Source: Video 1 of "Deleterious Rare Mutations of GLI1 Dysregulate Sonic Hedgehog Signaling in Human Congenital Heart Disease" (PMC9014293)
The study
The authors sequenced GLI1-3, the transcription factor genes of the Sonic hedgehog pathway, in children with congenital heart disease and in controls. They tested rare GLI1 variants in cultured cells and by injecting human GLI1 plasmids into zebrafish embryos at the 1-2 cell stage.

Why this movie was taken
It is one of five movies (S1-5) listed as showing heart blood flow and beat rate after overexpressing wild-type human GLI1. Whether this particular embryo was injected or is an uninjected control is not made explicit. The red signal fits the Cmlc2-mCherry strain used in the paper, in which mCherry marks heart muscle; the movie caption does not name the strain. Blood itself is not labelled. Single panel, widefield fluorescence, probably Olympus IX83, at about 72 h post injection. No clock is printed and the frame interval is not stated. The scale bar reads 100 pixels (in Chinese), so physical size is unknown.

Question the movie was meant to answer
What do the shape of the heart and its beating look like in this embryo?

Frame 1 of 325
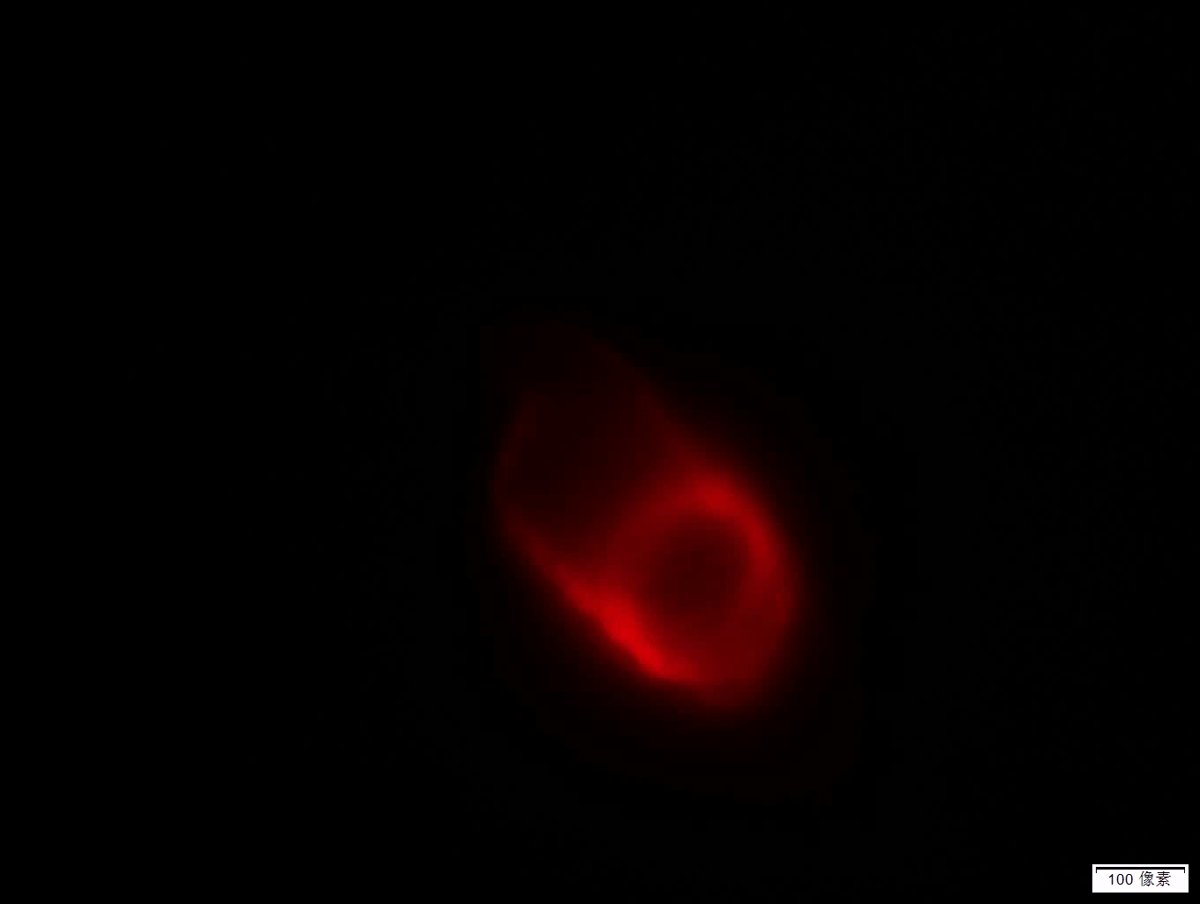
The heart of this roughly three-day zebrafish embryo is a two-chambered muscle pump. If this is the Cmlc2-mCherry line, cardiomyocytes make mCherry from the myosin light chain promoter, so the signal maps the heart wall, while the unlabelled blood can only be inferred from the cavities. In normal zebrafish at this age, pacemaker cells at the venous inlet start each beat. Excitation sweeps the thin-walled atrium, pauses at the atrioventricular canal, then crosses the thicker ventricle, which ejects blood into the outflow tract. GLI1 is a transcriptional effector of Sonic hedgehog, a pathway that helps specify and loop the heart, so excess human GLI1 could alter chamber form or rhythm; whether this embryo received it is not stated.

Here the myocardium encloses two joined compartments. The stronger-labelled one, a thick wall around a round, dim lumen, is probably the ventricle; the faint, broad sac beside it is probably the atrium, whose thinner muscle layer puts less mCherry in the light path. The ventricular lumen is open, so that chamber is not fully contracted, but one frame cannot separate filling from early ejection. The chambers partly overlap in this widefield projection, so neither looping nor the width of the canal can yet be judged.

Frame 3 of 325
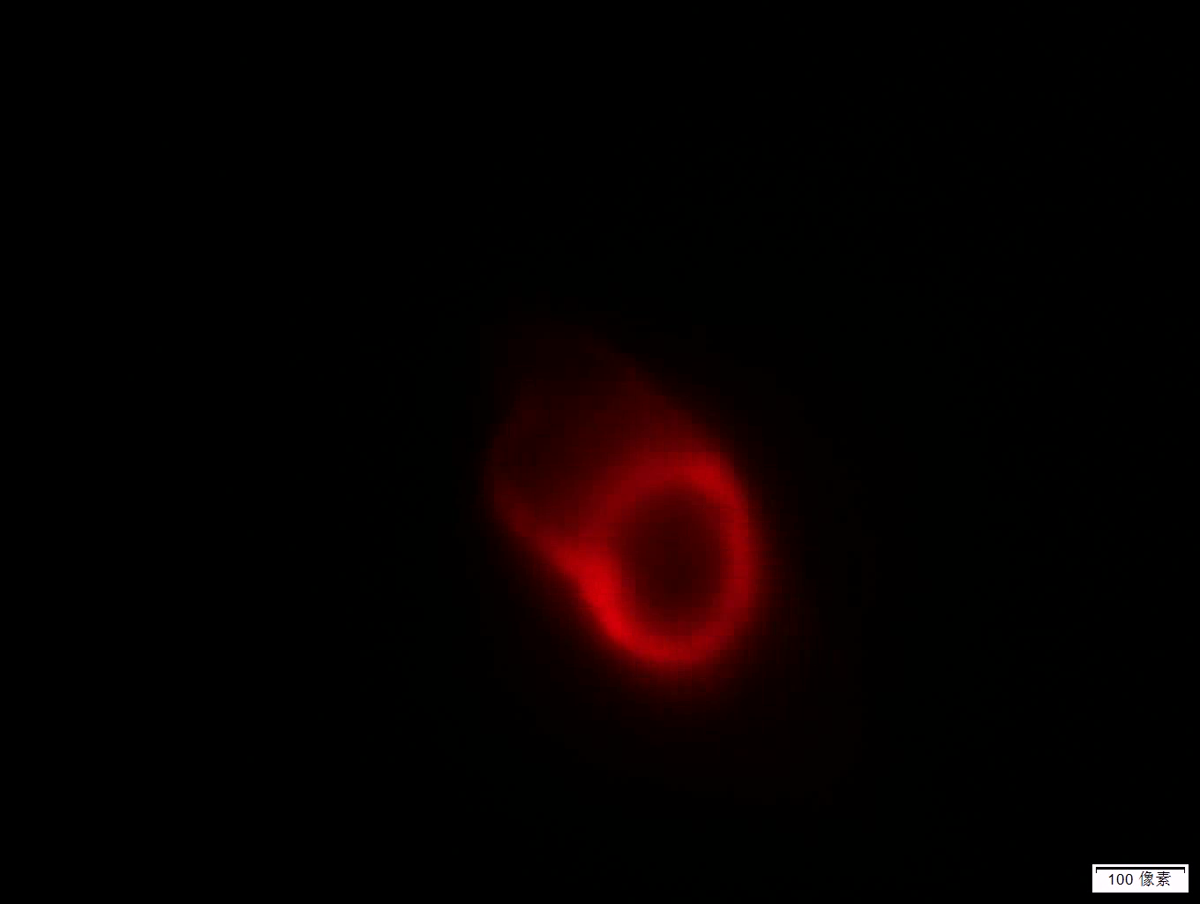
The ventricle has contracted: its far wall has moved inward toward the atrium, its outer outline is smaller, and its myocardium now forms an even, strongly labelled ring. All of this happens in the last step, because the second frame only repeats the first. In cardiomyocytes generally, the action potential opens calcium channels, and the rising calcium lets myosin pull on actin. Sarcomeres shortening together around the chamber would draw in the wall this way.

The cavity, however, has not narrowed; it looks longer and clearer inside the smaller outline. The ventricle is therefore probably near the end of its contraction, perhaps already starting to relax on the inside, rather than just beginning. A tilt or a shift through focus may add to the change, and ejection cannot be seen. The broad thickness in the earlier frame was probably partly wall seen obliquely, not true muscle thickness. The atrium changes much less, and its outer border moves slightly outward while the ventricle shortens, which fits the two chambers moving out of step. Whether this is systole depends on the ventricle re-expanding later.

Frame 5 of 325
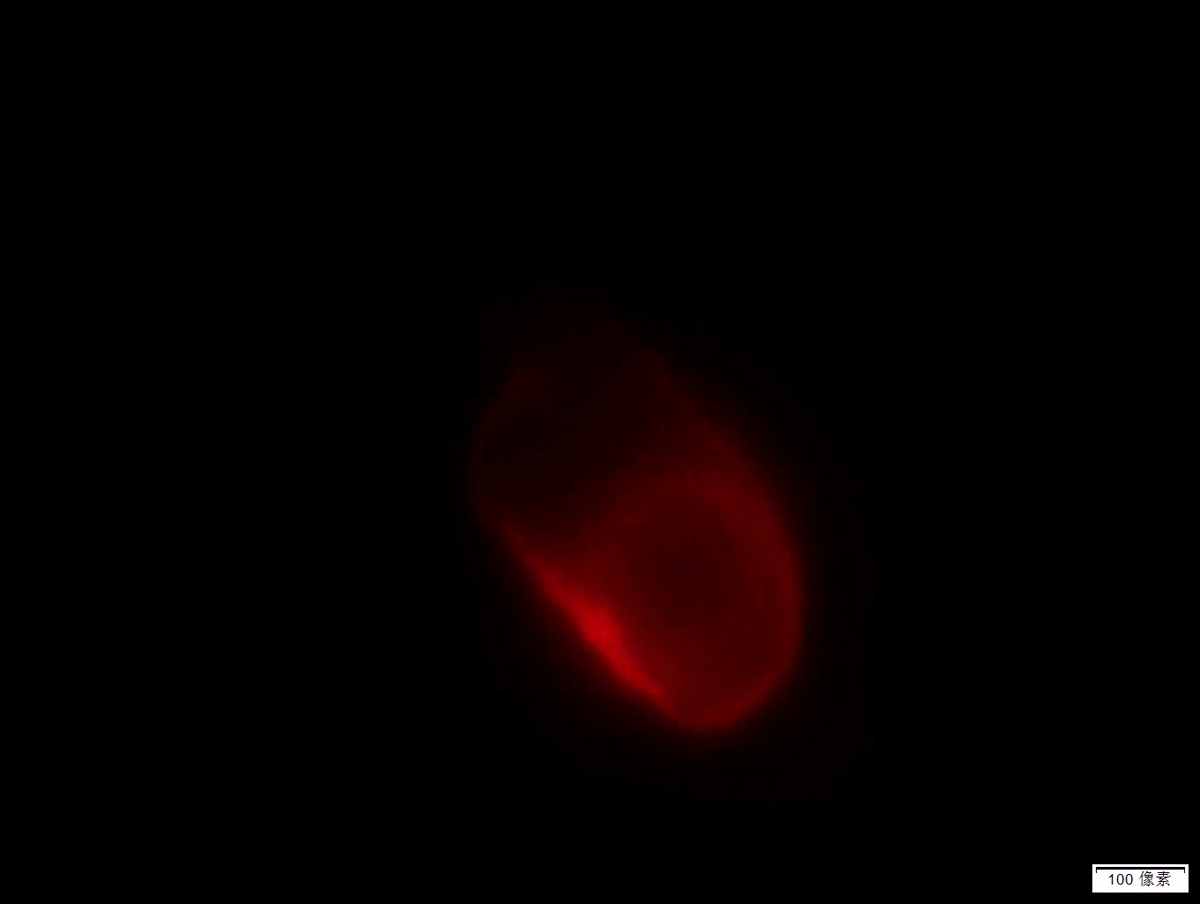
The ventricle has re-expanded, so it is probably relaxing and filling, which supports reading the previous small ring as late systole. Its outline lengthens and widens, mostly in the first step, then grows only a little while its inner edge continues to blur. In cardiomyocytes generally, relaxation follows when calcium is pumped back into the sarcoplasmic reticulum and myosin releases actin, letting incoming blood stretch the wall. mCherry is too stable to disappear this fast, so the thinner, dimmer rim probably reflects the same muscle spread over a larger surface, with some loss of focus. Some of the earlier ring's thickness was therefore probably real contraction thickening.

The atrium does not shrink either: its outer border moves clearly outward, almost all in the first step, as the ventricle opens. A contracting atrium would narrow, so this first part of filling is probably passive, with the relaxing ventricle opening by recoil while blood enters from the veins and atrium. Some of the atrial movement may be the whole heart shifting as the ventricle lengthens. The strongly labelled flank between the chambers persists, probably wall seen edge-on or overlapping muscle.

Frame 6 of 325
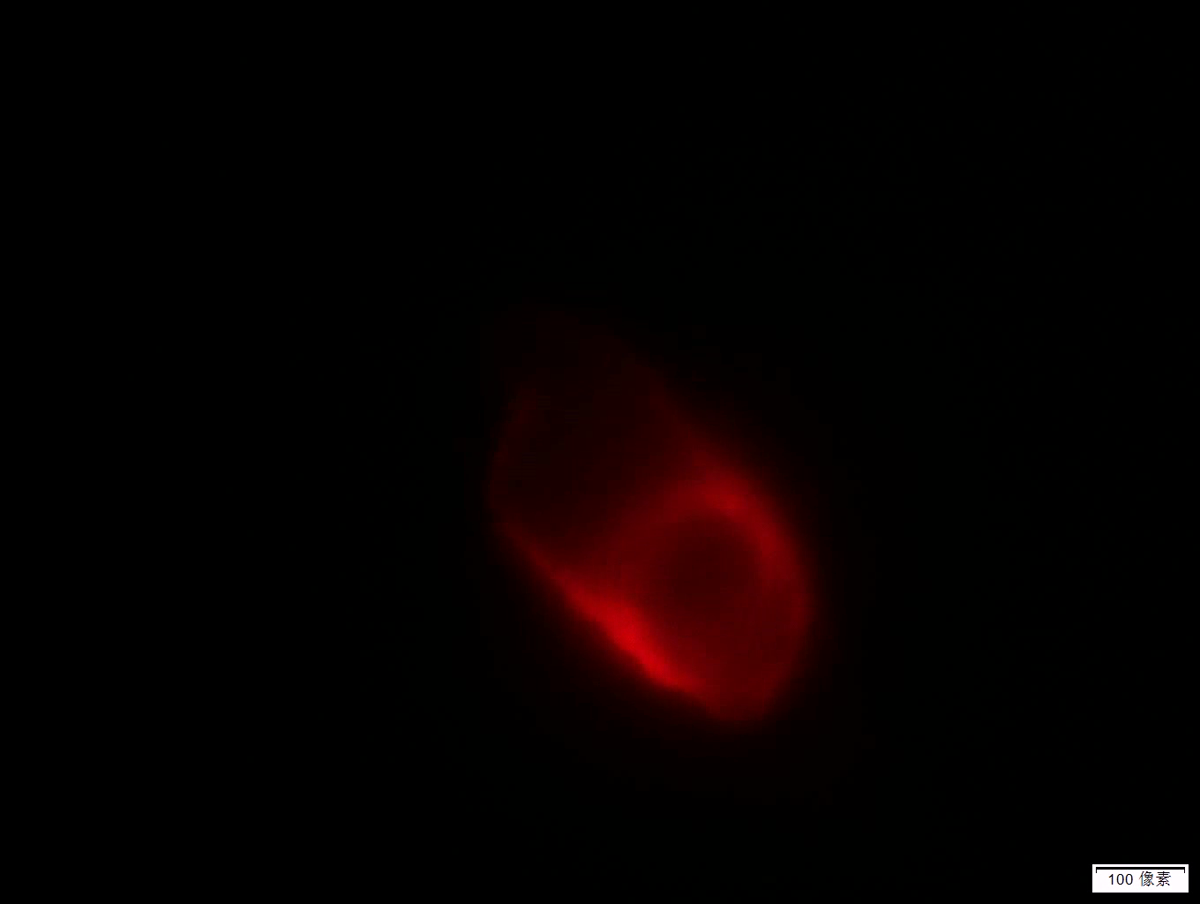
The atrium is probably contracting, just ahead of the ventricle. In this one step its outer border moves inward through most of its travel and its opposite border also moves in, so the chamber truly narrows, while the ventricular far tip has barely begun to withdraw and its free wall is pushed slightly outward. A shift of the whole heart would not bring both atrial borders together. Known zebrafish physiology would explain this order: excitation reaches the ventricle after a delay, and atrial contraction supplies much of the final ventricular volume [PMC8771564]. The unlabelled blood cannot show that transfer here.

The ventricle is probably starting its own contraction in the same step. The flank on the atrial side moves inward, and the shoulder nearest the atrium forms a thick, strongly labelled band around a smaller, more sharply bounded lumen. Shortening cardiomyocytes would pack the same mCherry into a thicker wall, although tilt could add to this. The far tip stays thin and weakly labelled, so shortening is still early or uneven; one step cannot show which way excitation travels within the ventricle. Narrowing, expansion and renewed narrowing support a repeating beat.

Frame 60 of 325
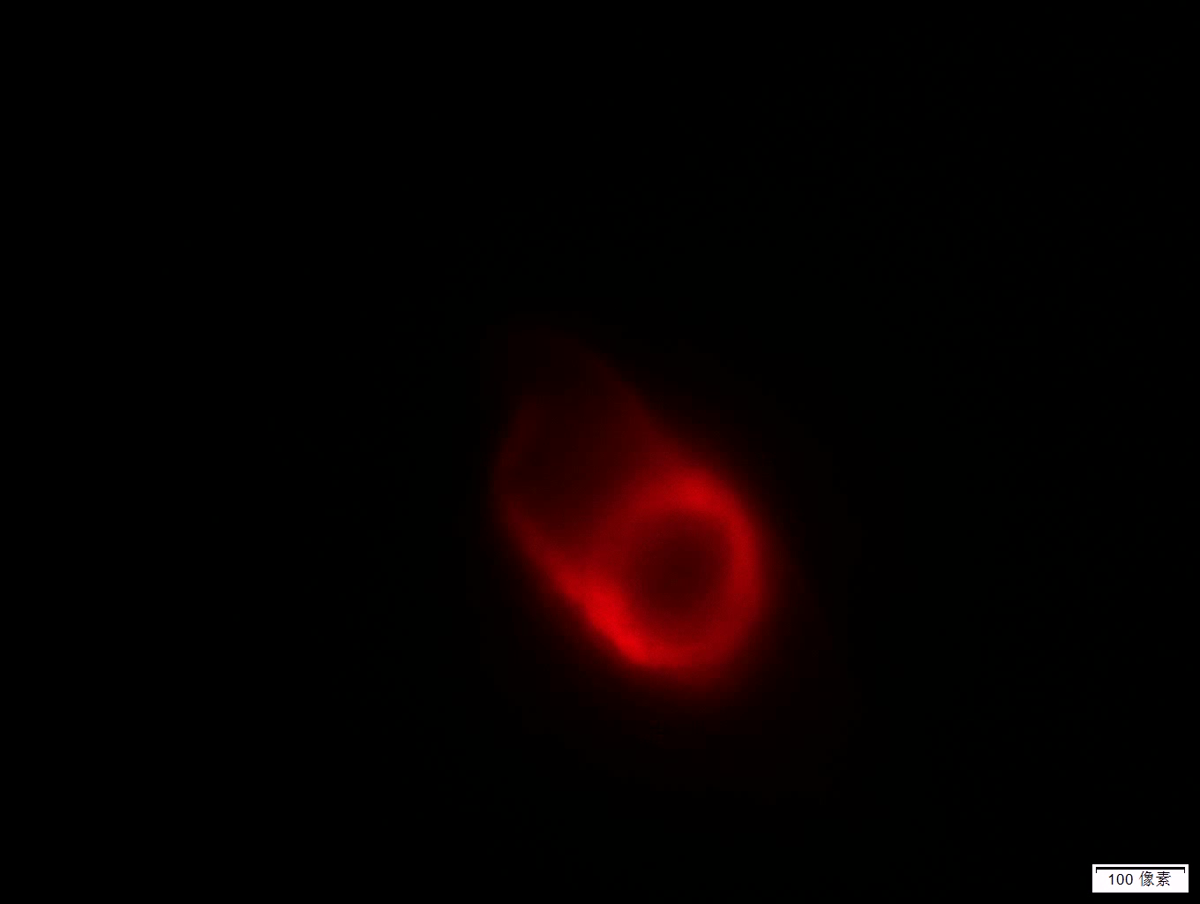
The ventricle is still cycling between a large, thin-walled filled state and a small, thick-walled contracted one, about ten beats on, with no visible loss of strength. Here it is contracted: the far tip has drawn in toward the atrium, and the myocardium forms a nearly complete, strongly labelled ring around a clearly smaller cavity. That lumen narrowing makes true shortening likelier than tilt alone and suggests ejection, though the unlabelled blood cannot show it. The projected outline shrinks by about a third in each contraction. The cavity stays open, so some blood probably remains, but a projection cannot give ejection fraction.

The beat has a steady rhythm of about 5.5 frames. The ventricle narrows over about three frames, then reopens almost completely in one. The apparent jump from filled to contracted just before this frame is not a faster beat: about two images are missing there, and the timing agrees with the beats on either side. 

The atrium moves in first. As in the earlier beat, its outer border draws in while the ventricular tip is still extended, and it has nearly reached its limit when the ventricle is only partly shortened. The chambers overlap in time but contract in atrium-then-ventricle order.

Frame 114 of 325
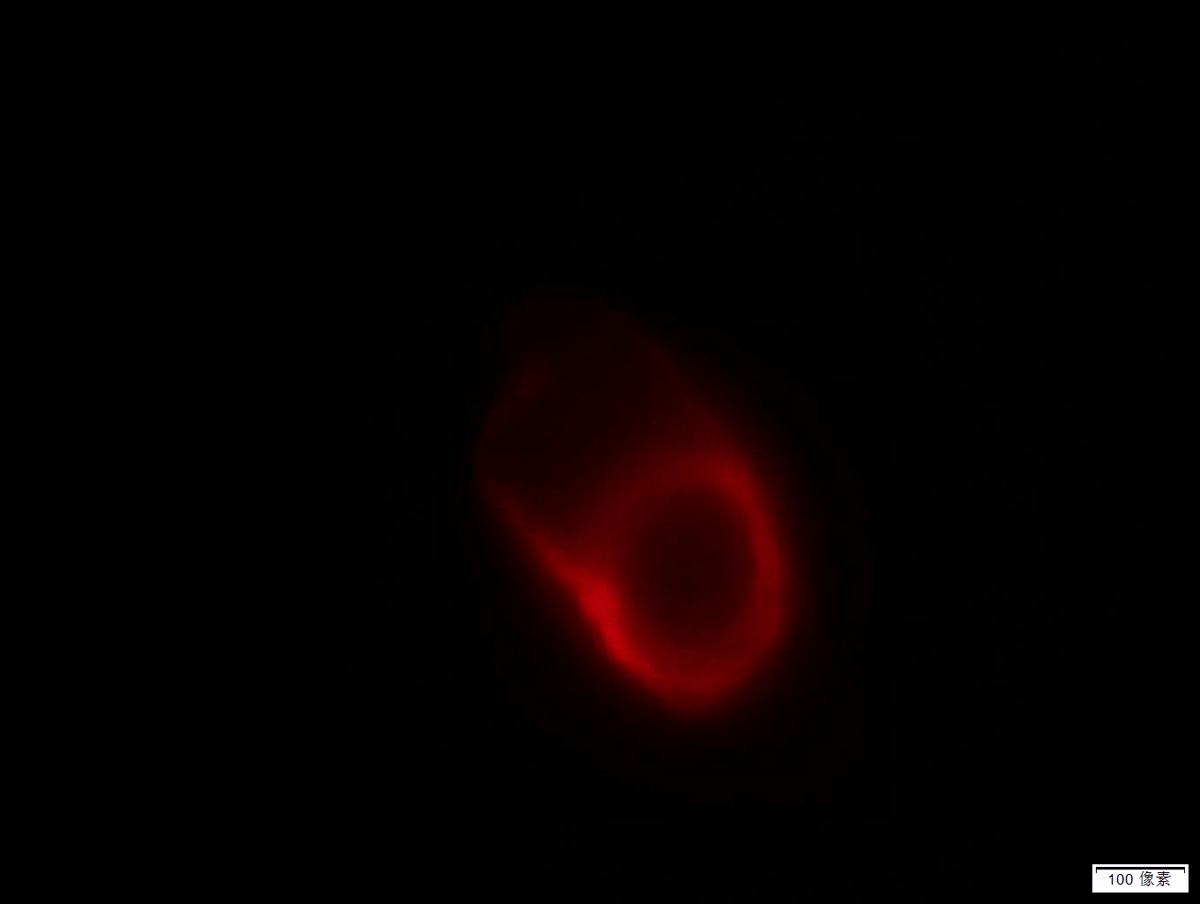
The ventricle is still a working pump another ten or so beats later. It has returned to almost the same small, thick-walled form as at the last note, so the end point of contraction is reproducible, with no visible weakening, dilation or lasting reshaping. It is now relaxing: the lumen enlarges and the wall thins and dims as the far tip moves away from the atrium, though the chamber has not regained its fullest size.

The rhythm has held at about 5.5 frames per beat. Shortening is the slower limb and reopening the faster one, so the wall is drawn in gradually and then springs open. Relaxing muscle, elastic recoil and incoming blood could together produce that fast opening, but wall motion alone does not report calcium. The sudden narrowing shortly before this frame again falls where images are missing, and the small state that seems to last several frames is one repeated image.

The atrium leads throughout these beats: its outer border draws in about one frame, a fifth of a beat, before the ventricular tip. It also starts outward again while the ventricle is still shortening, so the atrium begins to refill during ventricular systole. This gives no sign of conduction block. The thick strip on one flank persists through the cycle, favouring overlapping or edge-on muscle over local contraction.

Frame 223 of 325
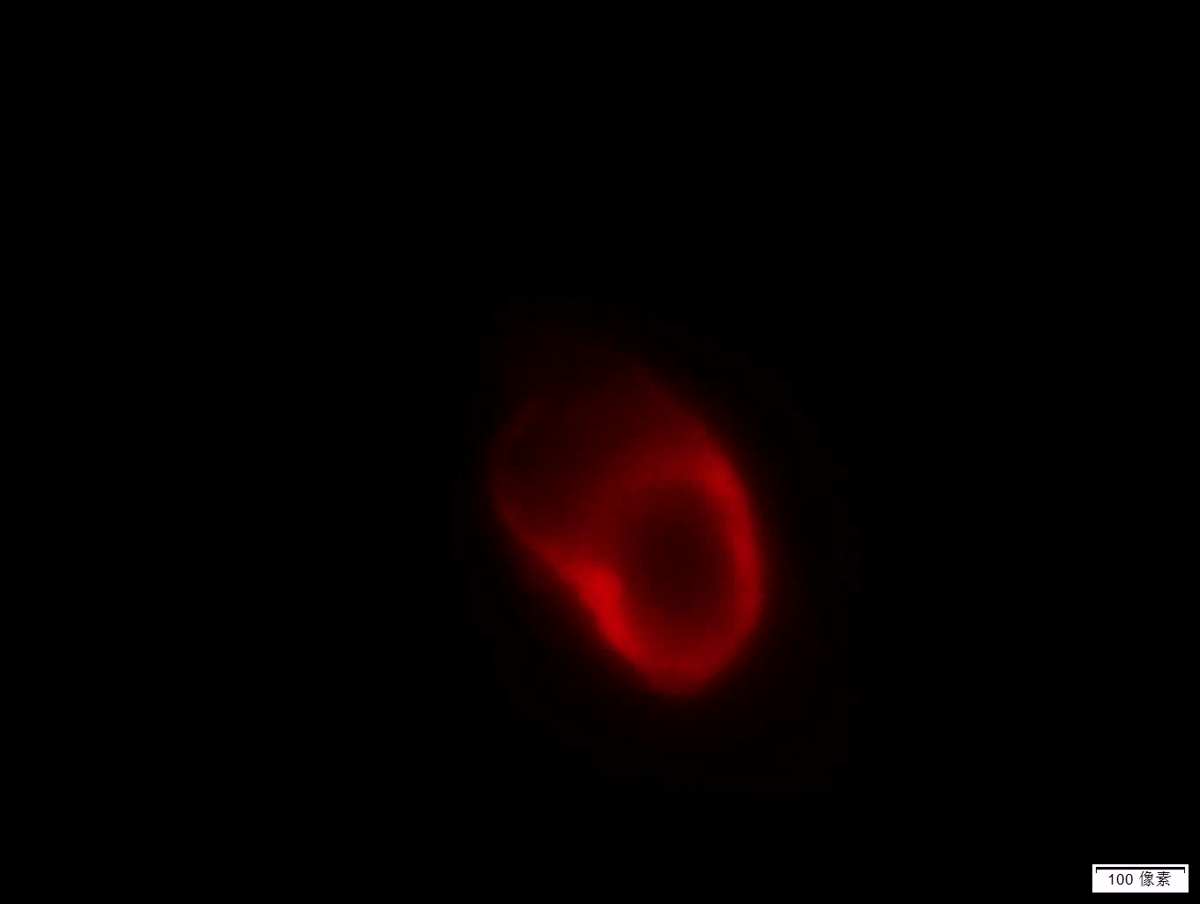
The heart keeps beating through another twenty or so beats, with the same basic form and a rhythm still close to 5.5 frames per beat: one broad, faint atrium joined to one strong-walled ventricle, and no progressive dilation or loss of wall motion. The ventricle is just leaving its contracted state as its wall begins to thin and dim; the small shape that appears to last several frames before this is one repeated image, not a pause. It is smaller here than in the last note because relaxation has only begun, so this is not evidence of lasting shrinkage.

The cavity first lengthens toward the atrium while the far tip barely moves. The same order appears in earlier beats, so early widening is probably genuinely uneven, with the inner space opening before the whole chamber lengthens. Blood entering at the atrioventricular end could do this, but the blood is unlabelled. The thick flank strip also slims as the ventricle opens, so it is probably partly shortening muscle as well as overlap.

The atrium has continued to draw in about a fifth of a beat before the ventricular tip. In the last beat the ventricular ring is less cleanly outlined than at the same stage earlier, so the heart may be starting to tilt.

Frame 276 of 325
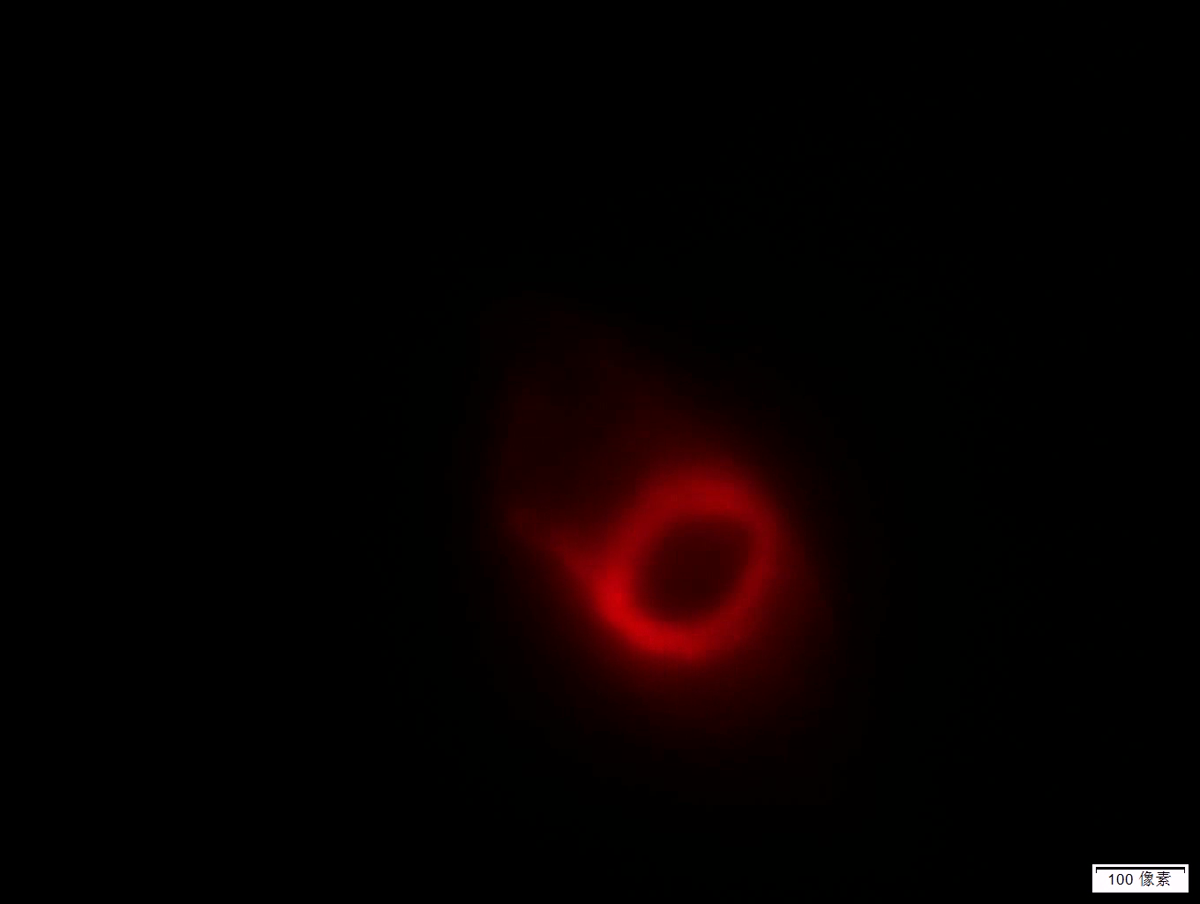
The ventricle is still contracting and relaxing vigorously, after the heart was briefly moved out of its usual view. Over roughly a dozen frames the familiar ring and atrium gave way to a sharp-edged oval chamber with a small looped structure at its tip, then blurred, then returned slightly turned. That is probably the embryo or heart rolling; the small loop could be the atrioventricular or outflow region, but its identity is unsettled. The chamber kept shrinking and enlarging throughout, and the beats afterwards fall within about a tenth of a cycle of where the earlier rhythm predicts, so pacemaking was not interrupted.

The smaller, thicker ring than in the last note is a contracted phase against a relaxing one, not remodelling. In this beat the ventricle opens over two steps, its wall thinning and dimming, then narrows over two as the wall evens into a thick ring. Opening and narrowing take similar times in this view.

Contraction first looks uneven: the flank nearest the atrium is strongly labelled while the far wall is still diffuse. Excitation could arrive at different times, but motion or focus blur is as likely. The atrium is fainter and less sharply outlined since the heart settled, while the ventricular ring stays distinct. A changed tilt explains this better than loss of atrial muscle, and atrial timing cannot be judged here.

